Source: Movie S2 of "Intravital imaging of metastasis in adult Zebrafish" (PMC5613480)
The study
The authors inject zebrafish melanoma cells (ZMEL1 line) into the common cardinal vein of transparent young adult casper zebrafish (6 to 10 weeks old, irradiated beforehand), then image the living, anaesthetised fish by confocal microscopy to follow tumour cells at sites away from the injection.

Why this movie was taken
It is one of two short movies showing tumour cells in the vasculature in the first hours after injection; this one was taken 140 min post-injection. Green: GFP-labelled ZMEL1 cells. Red: blood vessels, labelled by flk:dsRed2 (the caption does not restate the genotype). The single panel shows sub-dermal vasculature; the paper's imaging region is the posterior of the fish, beside the spine near the tail fin, held in low-melt agarose. The printed clock runs from 00:00 to 01:58; the caption says seconds, and it is most likely min:s, so about 0.5 s per frame over 225 frames. Scale bar 100 µm. Whether frames are single planes or projections is not stated.

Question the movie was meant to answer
How do the injected tumour cells behave in the small vessels over about two minutes, and do they change position relative to the vessels?

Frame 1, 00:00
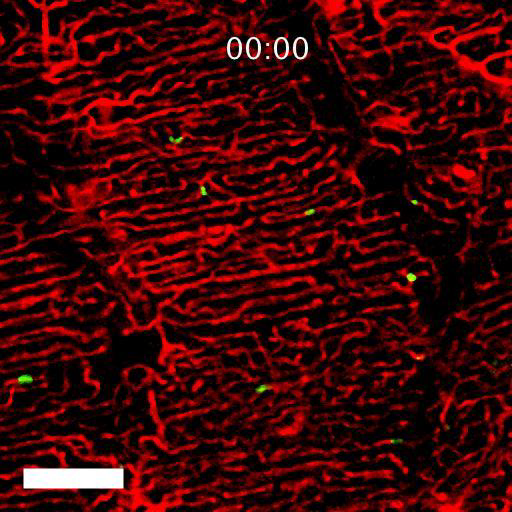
The system is the microcirculation of a living young adult zebrafish with melanoma cells loose in it. Endothelial cells, reported by flk:dsRed2, build a dense bed of narrow capillaries that run mostly parallel and join through short cross-branches. This layout is typical of capillaries following muscle fibres, so the oblique vessel-poor bands are probably connective-tissue septa between muscle segments. A few wider vessels at the margins probably feed or drain the bed. Plasma and blood cells are unlabelled, so flow itself cannot be seen.

ZMEL1 cells injected into the common cardinal vein would have reached the heart, then the gills and finally the systemic arteries. The irradiation presumably limits immune rejection of the cells. The movie probes whether cells that have come this far are lodged, carried along or crawling.

At 140 minutes, about eight clear GFP-positive cells have dispersed through the bed, singly rather than in clumps. Most are roughly 6–15 µm long, close to capillary calibre. Several are elongated along a vessel and one is bent into a V, perhaps at a branch, which would fit squeezing into tight lumens. Size-limited arrest is therefore plausible, but one frame cannot separate arrest from slow transit, or prove that each cell is inside a vessel.

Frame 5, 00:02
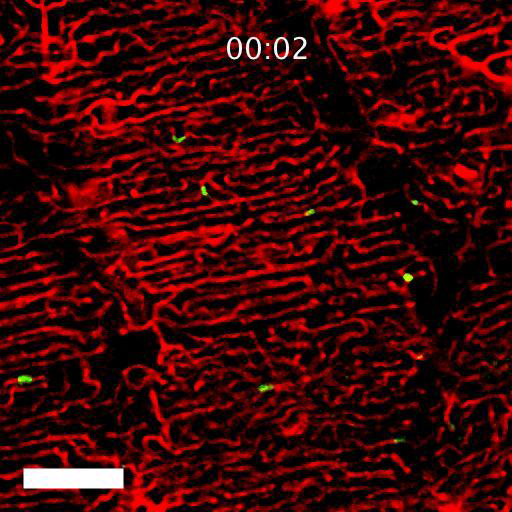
The melanoma cells are holding their places, so free transport by the blood is now unlikely for the ones visible here. Each of the roughly eight clear GFP-positive cells is still beside the same vessel landmarks, and none clearly changes branch or deforms further. Small displacements of a few micrometres go back and forth, and nearby capillaries shift too. These probably come from tissue movement in the live fish or line-by-line scan jitter rather than migration.

In perfused capillaries blood typically moves at hundreds of micrometres per second, so a freely carried cell should travel far along its vessel within two seconds. The cells' near-capillary size still favours wedging, with flow pressing them into the lumen, but adhesion to endothelium or locally stalled flow would look the same. Crawling, usually micrometres per minute or slower, could not show in this interval. The endothelial network itself shows no lasting change.

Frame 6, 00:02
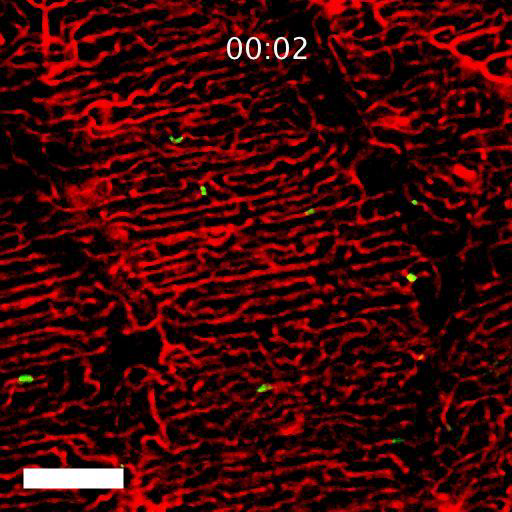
The melanoma cells stay lodged over this further half-second or less, with no cell entering, leaving or switching capillary. The V-shaped cell and the bright rounded cell beside the vessel-poor band shift about 3 µm in opposite directions. Endothelial landmarks at about the same level as each cell appear to shift the same way by a similar amount, so the cells are moving with their vessels rather than along them. That fits a living tissue being nudged, perhaps by heartbeat or gill movements, while the scan builds the image line by line. This slightly strengthens the case that the cells are held in place.

The elongated cell in the lower part of the bed keeps its place at the end of a vessel segment, and its slight tilt and change in outline are within the frame-to-frame variation. What holds the cells, whether wedging, adhesion or stalled flow, remains unresolved.

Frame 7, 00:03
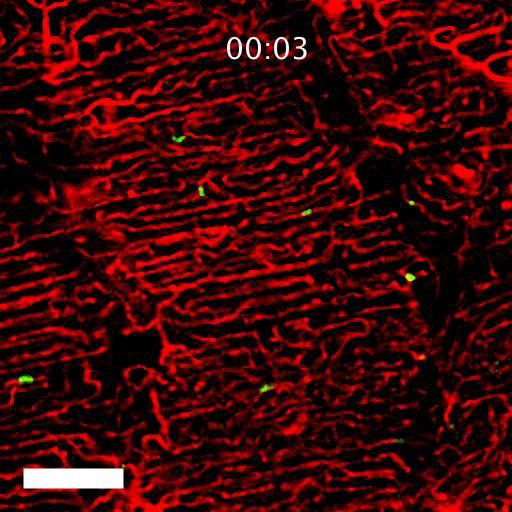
The melanoma cells remain lodged: over this roughly half-second to one-second step, none travels along a capillary, joins another branch or leaves the bed. The V-shaped cell shifts about 3 µm one way while the short upright cell below it shifts about 2 µm the other way. The capillary loops and junctions beside each one move by about the same amount in the same direction, so each cell keeps its place relative to the endothelium. The tissue is therefore probably still being nudged while the scan passes over it.

The dimmest GFP-positive spots, near the tissue margin, fade or shift slightly, and some endothelial patches also change in sharpness. Slight movement through the focal plane would explain both, so these are not evidence of cells arriving or dying. The V-shaped cell keeps its bend, which fits a body moulded to its lumen, but does not separate wedging from adhesion or stalled flow.

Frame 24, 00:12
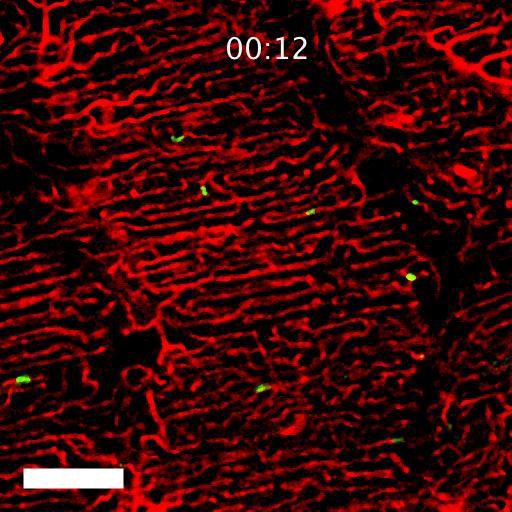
The melanoma cells remain arrested across about nine more seconds while the tissue around them is jerked rhythmically. Roughly three times a second the capillary bed is displaced for less than a tenth of a second, typically by about 3 µm, and always toward the same side. The strongest jerk here, at 00:07, carries the upright cell about 7 µm together with the capillaries across the bed at its level, and both are back half a second later. None of the clear GFP-positive cells slips forward, changes branch or washes out.

Because each frame is scanned line by line, a jerk catches only the cells being scanned at that instant. At 00:12 it catches the two cells lower in the bed, while the upright cell, the elongated cell beyond it and the small septal cell have returned from the previous one. They seem to move in opposite directions, but none is crawling.

The jerks run nearly parallel to the capillaries, and so probably along the muscle fibres and body. Adult zebrafish hearts beat at about 80 per minute at 22 °C and 180 at 32 °C (PMC7219707), so a fast heartbeat could drive this rhythm, as could gill movement. If the capillaries are perfused, the cells have withstood many pressure pulses, but wedging, adhesion and stalled flow remain possible.

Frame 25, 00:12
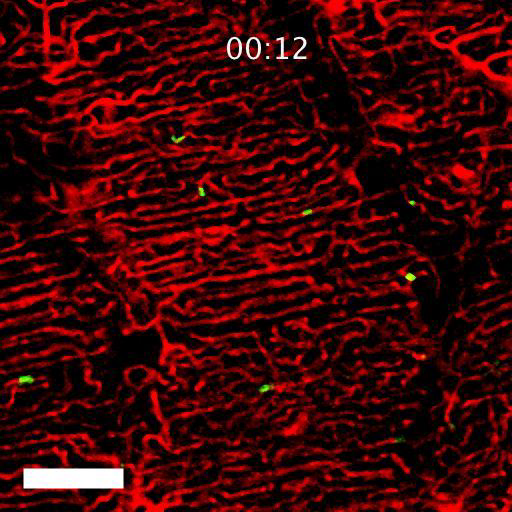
The melanoma cells are still arrested, and this half-second step catches the end of one tissue jerk and the arrival of the next. The two cells lower in the bed return about 3–4 µm to their resting places, while the upright cell, the elongated cell beyond it and the small septal cell are now carried about 2–3 µm toward the side the lower cells have just left. The V-shaped and bright cells, scanned between jerks, barely move. The opposite shifts therefore reflect when each level was scanned, not cells crawling in different directions or a bed that stretches unevenly. The capillaries beside each group shift with it.

The V-shaped cell's two arms look crisper, and a thin vessel along the upper septum becomes more continuous. Both fit a slight focus change better than cell reshaping or vessel growth. No cell advances along its capillary, so the cause of arrest remains open.

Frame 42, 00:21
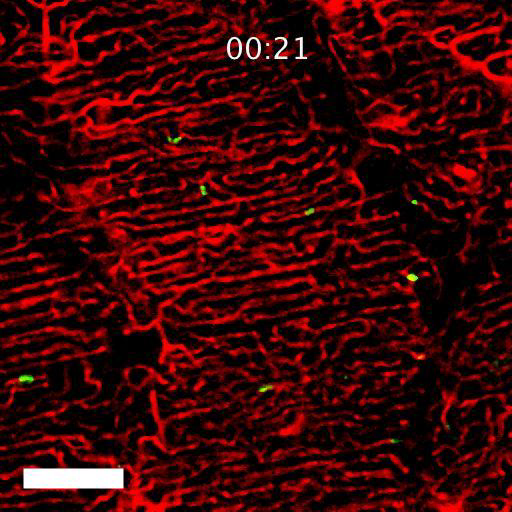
The melanoma cells stay arrested for another nine seconds, so the clear GFP-positive cells have now held their sites for about 21 seconds. None passes a capillary junction or washes out. The rhythmic jerks continue, and two successive strong ones test the hold: the V-shaped cell is carried about 6 µm at 00:18 and the bright rounded cell about 7 µm at 00:19. The capillaries at each cell's level move about as far, and each cell is back within half a second.

At the end of the interval another jerk has caught the V-shaped cell, which lies about 3–4 µm to one side with a shallower bend. It has made the same shift and returned several times, so it is not creeping along its vessel. The upright cell, the elongated cell beyond it and the two cells by the septum have meanwhile returned about 2 µm from their last displacement, and the two lower cells hardly move.

The thin vessel along the upper septum, which had become more continuous, is broken up again. A capillary would hardly regress in seconds, so this supports slight focus change, which could also flatten the V-shaped cell's outline. The holding force remains unidentified.

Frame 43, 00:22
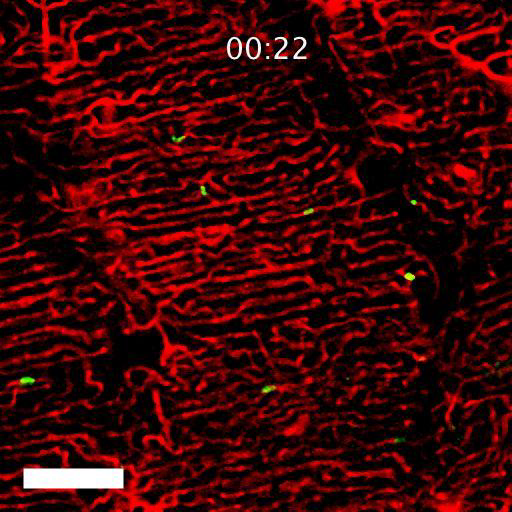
The melanoma cells remain arrested over this second or less, and the V-shaped cell now supports the earlier reading that it was being rocked. It swings back about 4 µm, reversing its last displacement, and its bend looks crisper again, so the flattening was not lasting reshaping. The looped capillary at a similar level moves the same way.

The lower elongated cell shifts about 3 µm together with the upright vessel and hooked capillary near it, keeping its place at the end of its vessel segment. The bright rounded cell moves about 3 µm the opposite way, while the upright cell hardly moves. Level-dependent tissue motion during scanning explains this better than independent crawling.

A cross-branch above the lower cell and a curved vessel beside the bright cell look more continuous, whereas a branch at the upper septum fades. These probably reflect focus change, not vessel remodelling. The cause of arrest is still unresolved.

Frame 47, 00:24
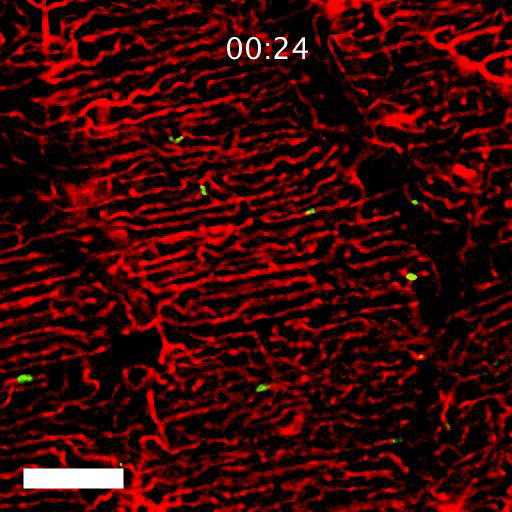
The melanoma cells stay arrested, although the lower elongated cell appears to move about 6 µm in under two seconds. The capillaries at its level move about 5 µm the same way, and the cell remains at the end of its vessel segment. Without those endothelial landmarks, this could be mistaken for slippage along the capillary; the 1 µm or so left over is within measurement error. The shift adds two tissue movements together: the cell starts about 3 µm to one side in a brief overshoot and ends about 3 µm to the other as the next jerk catches it. In between it lies near its resting place, so this is not a steady slide.

The cell at the far end of the lower bed ends about 3 µm in the same direction, the V-shaped cell about 1 µm, the upright cell hardly moves, and the bright cell returns about 2 µm the opposite way. Each was scanned at a different moment of the rhythm, so these differences do not mean that the cells behave differently.

The V-shaped cell's arms now look almost separate, but unchanged spacing and earlier flicker favour a focus change over fragmentation. What holds the cells remains unresolved.

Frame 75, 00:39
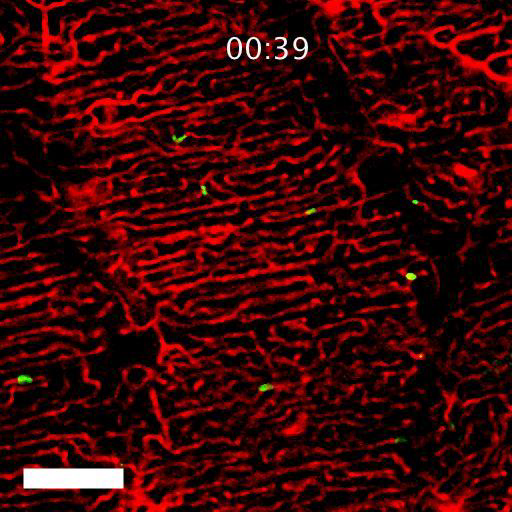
The melanoma cells remain arrested for another 15 seconds, and no clear GFP-positive cell passes a junction or washes out. Their total hold of about 39 seconds begins to constrain crawling as well as transport. A cell moving at 10 µm per minute, typical of fast amoeboid cells such as leukocytes, would have advanced 6–7 µm along its vessel. These cells stay within roughly 2–3 µm of their endothelial landmarks, so such rapid migration is unlikely. Slower crawling remains undetectable.

The V-shaped cell's arms join again into one continuous bent body, supporting focus change rather than fragmentation. The lower elongated cell returns about 3 µm from its last displacement, along with the upright vessel beside it and two dim GFP-positive spots by the lower septum. The upright and bright cells barely move. The jerks still recur about three times a second throughout the interval, and each brings the cells back with their vessels.

Endothelial connections show only focus-like flicker. Wedging, adhesion and stalled flow remain possible causes of arrest.

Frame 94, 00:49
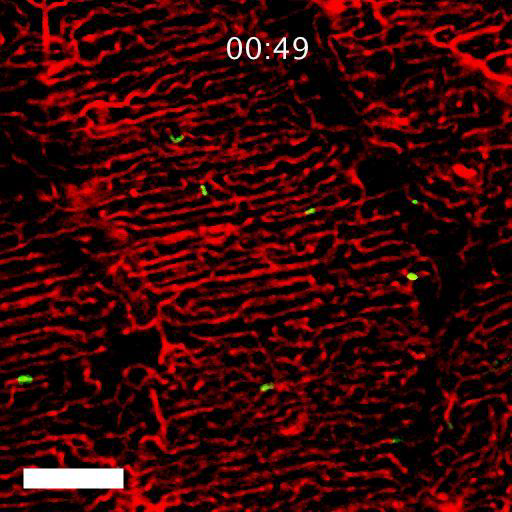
The melanoma cells remain arrested for ten more seconds, bringing the total hold to about 49 seconds. Each clear GFP-positive cell stays beside the same endothelial landmarks, and the V-shaped and upright cells keep their forms. The V-shaped cell ends about 2 µm to one side, caught in a jerk, while the bright and lower elongated cells end 1–2 µm the other way. These shifts are within the earlier motion, so sustained crawling faster than roughly 4–5 µm per minute now looks unlikely; slower crawling cannot be excluded.

No new cell lodges in the bed or is seen passing. In the companion movie, taken at 56 minutes and the same frame rate, travelling melanoma cells are plainly visible, many stepping tens of micrometres between frames. Cells moving like that would probably be seen here, so they are scarce or absent in this bed, although very fast or out-of-focus ones could still be missed. A tiny GFP-positive spot by the lower septum fades, probably through slight focus change, and does not show a cell being lost. What holds the cells remains unresolved.

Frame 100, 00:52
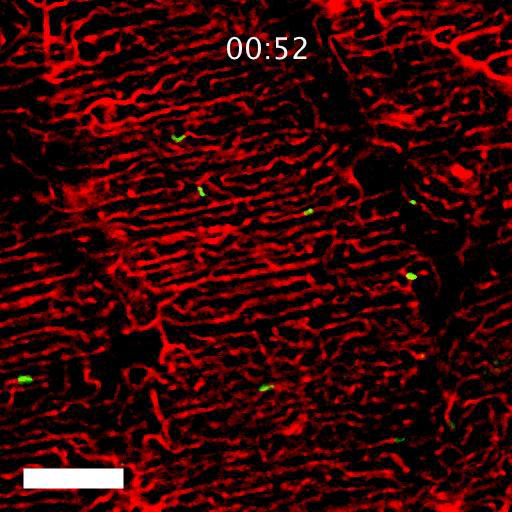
The melanoma cells remain arrested over these roughly three seconds, and the clear GFP-positive cells are still beside the same endothelial landmarks. The upright cell, the elongated cell beyond it and the small cell at the septum are caught about 2–3 µm to one side by the latest jerk, and capillaries at their level go with them. The V-shaped cell and the dim spots by the lower septum have returned about 2–3 µm from the jerk that displaced them before. The opposite shifts are thus two moments of one rhythm, not separate movements of the cells.

The thin capillary curving along the septum now shows clearly on both sides of the small GFP-positive cell, which fits a body lodged in that lumen, although a cell just above or below it could look the same. At about 5 µm across, this body could be a cell fragment, or the edge of a larger cell partly out of focus. The capillary's clarity flickers with focus, so this is not vessel growth, and the cause of arrest remains open.

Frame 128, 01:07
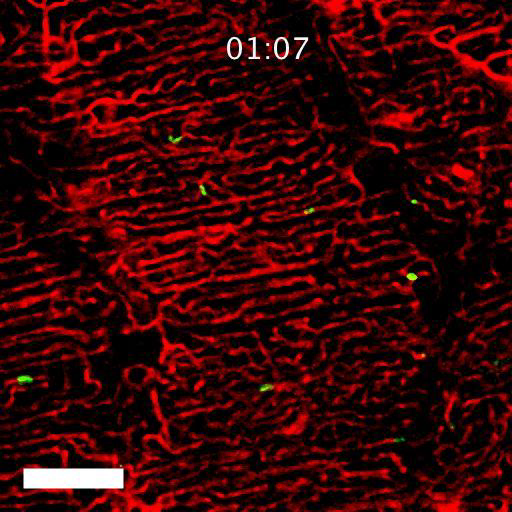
The melanoma cells remain arrested for another 15 seconds, bringing the hold to about 67 seconds, with no clear cell passing a junction or washing out. The two cells in the lower bed, some 240 µm apart, shift 4–5 µm the same way at 00:53 and again at 00:59, each time returning together within half a second. Near 01:01 a stronger jerk carries capillaries in the middle of the bed about 9 µm at a level where no clear GFP-positive cell lies. Such synchronous, reversible excursions fit displaced tissue, not crawling.

The V-shaped cell ends about 3 µm to one side, but it makes the same brief shift and returns more than once during the interval, so it did not creep there. Sustained crawling above roughly 3–4 µm per minute is now unlikely.

The elongated cell beyond the upright one now looks two-lobed, and GFP overlaps flk:dsRed2 at one end. It lies along a capillary, so this fits close contact with the vessel wall; a slight focus shift would explain the lobed look better than division or fragmentation. Overlap cannot show whether adhesion or wedging holds it, and stalled flow is not excluded.

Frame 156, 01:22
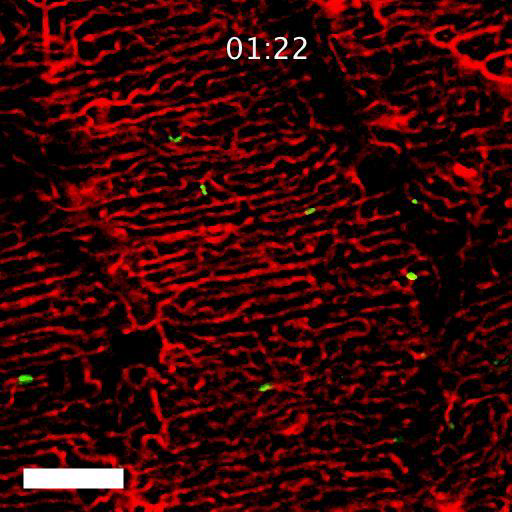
The melanoma cells remain arrested at about 82 seconds, with each clear GFP-positive cell still at its endothelial landmarks. The elongated cell beyond the upright one and the small septal cell, about 100 µm apart, are jerked 5–6 µm the same way at 01:14 and again at 01:17, and both times return together within half a second. Capillaries across the bed at that level make much the same excursions. The other cells, scanned at other moments, do not share these two jerks. Cells pushed along separate lumens would hardly retreat in step so quickly, so brief tissue displacement fits better than slipping. With almost no net displacement, sustained crawling above about 2–3 µm per minute looks unlikely; slower crawling, common in mesenchymal tumour cells, could still be missed.

The elongated cell again looks like a single body, weakening division or fragmentation as the reason for its two lobes. The upright cell's notch is deeper, but it has varied before. Wedging, adhesion and stalled flow remain indistinguishable.

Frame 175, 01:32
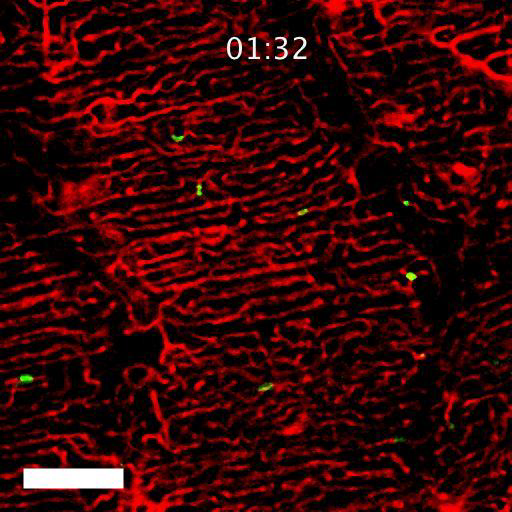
The melanoma cells remain arrested at about 92 seconds, although one of the strongest jerks of the rhythm catches the middle of the bed in the last frame of this interval. The elongated cell beyond the upright one and the small septal cell, both near their resting places half a second earlier, are now displaced about 7–9 µm the same way. Capillaries right across the bed at their level move about 8–9 µm in that direction, so the endothelium carries these cells along rather than letting them slip. The bright cell hardly moves because it was scanned outside the jerk, and the two lower cells are back from an earlier one. Whether the tissue springs back from this jerk, as before, is not yet visible.

The upright cell shifts about 4–5 µm and loses its tilt, its lower end moving farther than its upper end. The capillaries show the same change, from about 3 µm at the cell's upper end to about 7 µm at its lower end. The jerk was therefore growing while the scan crossed the cell, so this is skewed recording of moving tissue rather than active reshaping.

The steady resting positions give no sign of creeping, but do not distinguish wedging, adhesion and stalled flow.

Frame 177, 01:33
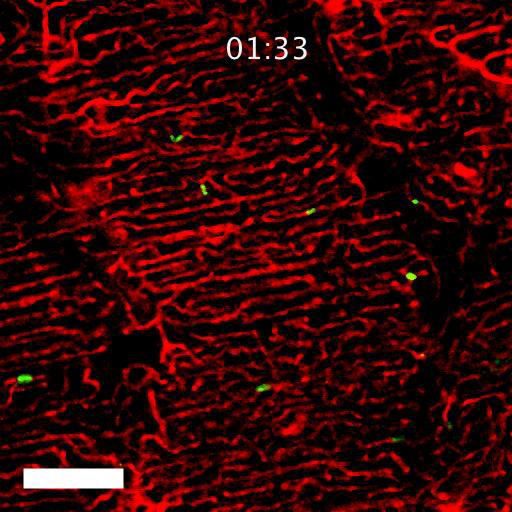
The melanoma cells remain arrested as the tissue returns from the strong jerk. The elongated cell beyond the upright one and the small septal cell move back about 7–9 µm together within half a second, and then hold. The capillaries at their level return by a similar distance, while the bright cell stays put and the two lower cells are caught 2–3 µm out by a later jerk. So complete and quick a return, at cells about 100 µm apart, fits tissue released after a brief pull. Cells slipping along separate lumens would hardly reverse in step.

The upright cell regains its tilt as it swings back 4–5 µm, confirming that the moving tissue, not active reshaping, had straightened it.

GFP overlap with flk:dsRed2 drops in both elongated cells within this second, so the overlap noted at 01:07 is weak evidence of wall contact and may depend on focus. The cells' hold survives the jerk, but wedging, adhesion and stalled flow remain possible.

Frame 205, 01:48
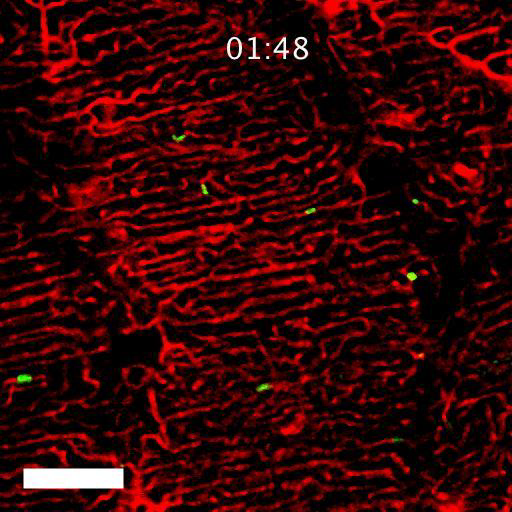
The melanoma cells remain arrested at about 108 seconds, and the recent strong jerk has not been followed by any delayed release. After the return, the elongated cell beyond the upright one and the small septal cell end within about 1 µm of where they settled, and no clear GFP-positive cell passes a junction or washes out. The bright cell briefly lies about 3–4 µm to one side near 01:43 and is back half a second later, one more beat of the rhythm rather than travel along a lumen.

The V-shaped cell ends about 2 µm away with a flatter bend, and the upright cell's notch partly fills. Both outlines flicker during the interval, so neither shows sustained squeezing or protrusion. Sustained crawling above roughly 2 µm per minute now looks unlikely, although slower mesenchymal movement could be missed. The dim septal spots and fine capillaries change only in focus-like ways. Wedging, adhesion and stalled flow remain unseparated.

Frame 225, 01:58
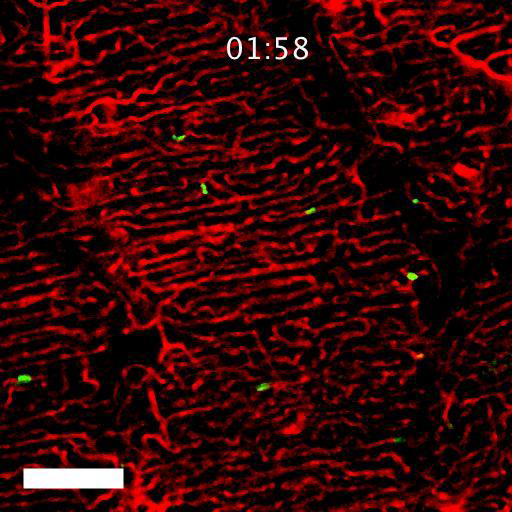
The melanoma cells remain arrested to the end of the movie, so about two minutes after it began each clear GFP-positive cell still sits at its original endothelial landmarks. In this last ten seconds the lower elongated cell repeatedly shifts 2–3 µm and returns, and the capillaries beside it make matching excursions as the tissue jerks continue. The V-shaped cell ends almost where it began the interval.

The upright cell's notch deepens again, but it has come and gone before, so neither division nor active squeezing is indicated. The bright cell's slightly longer outline is also within the flicker. The flk:dsRed2 signal is now about 15% dimmer than at the start while the GFP of the clear cells has hardly changed; the smooth decline suggests bleaching rather than loss of vessels.

At 140 minutes, these visible cells are therefore being retained rather than carried through. With the tissue motion removed, each has moved less than about 1 µm relative to its vessels in two minutes, so sustained crawling above roughly 0.5 µm per minute is unlikely. Near-capillary size makes wedging plausible, but adhesion and stalled flow would look the same without a flow marker. Slower crawling or extravasation would need a longer recording.

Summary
In this sub-dermal bed, endothelial cells reported by flk:dsRed2 form mostly parallel, cross-linked capillaries, probably following muscle fibres between connective-tissue septa. Injected ZMEL1 cells presumably reached it through the heart, gills and arteries. At 140 minutes, about eight clear GFP-positive cells are scattered singly through the bed, most of them near capillary calibre and several elongated along vessels.

From 00:00 to 01:58 these cells stay arrested beside the same endothelial landmarks; none enters, leaves or changes branch. What does move is the tissue. About three times a second the bed is jerked for less than a tenth of a second, always toward the same side and nearly parallel to the capillaries. Most jerks are about 3 µm, the strongest 7–9 µm (00:07, 00:19, 01:01, 01:17 and 01:32). Cells and capillaries are carried together and return together. Because frames are scanned line by line, each jerk catches only part of the bed, so cells at different levels falsely appear to move in opposite directions. The V-shaped and upright cells change outline reversibly, without sustained squeezing, protrusion or division. The endothelial network shows focus-like flicker and a gradual dimming of about 15%, probably bleaching, with no remodelling.

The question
The movie answers the question partly. It is clear about position: the visible melanoma cells are retained, and each moves less than about 1 µm relative to its vessels over two minutes. Comparing 00:00, 00:39, 01:22 and 01:58 shows this best, while 01:32–01:33 shows cells and endothelium displaced and returning together. Free transport of these cells is excluded, and sustained crawling above roughly 0.5 µm per minute is unlikely.

The companion movie at 56 minutes is a useful contrast. At the same frame rate it shows cells travelling through the vessels at up to roughly 100 µm per second or more, beside others that stay put. None is seen travelling here, which fits fewer circulating cells later on, although the two movies show different vascular beds. One cell there paused for about 15 seconds and was then carried off, so two minutes of arrest need not be permanent.

The movie does not show why the cells stop. Wedging fits their size, but adhesion or stalled flow would look the same because plasma and blood cells are unlabelled. Slower crawling, extravasation and very fast passing cells could be missed, and a position inside the lumen is not proven.

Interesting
1. The upright cell lies across the main capillary direction, and the V-shaped cell stays bent throughout. They may be caught in cross-branches or at junctions, or the upright cell may be partly outside a vessel. The orientation is clear, its cause uncertain. Z-stacks with a plasma dye and hours of follow-up could test this.

2. The jerk rhythm may be a physiological readout. Adult zebrafish hearts beat at about 80 per minute at 22 °C and 180 at 32 °C (PMC7219707), so three per second would need a warm or fast heart; gill movement or the mounting could also drive it. The rhythm is certain, its source is not, though its absence from the companion movie argues against a fixed scanner fault. Recording heart and gill movement during the scan would decide.

3. A small spot by the lower septum carries both GFP and dsRed2 signal in most frames, fading at times, as near 00:49. It could be tumour material against or inside endothelium, or an autofluorescent pigment cell. Its identity is uncertain; spectral imaging and uninjected controls would help.

4. The smallest GFP-positive bodies, about 5 µm across, could be fragments. In microfluidic capillary bifurcations, tumour cells including melanoma lines shed pieces averaging about 5 µm (PMC12376581). Confidence is low, since a cell partly out of focus would look similar. A nuclear marker in ZMEL1 cells, with stacks from the first minutes after injection, would distinguish them.

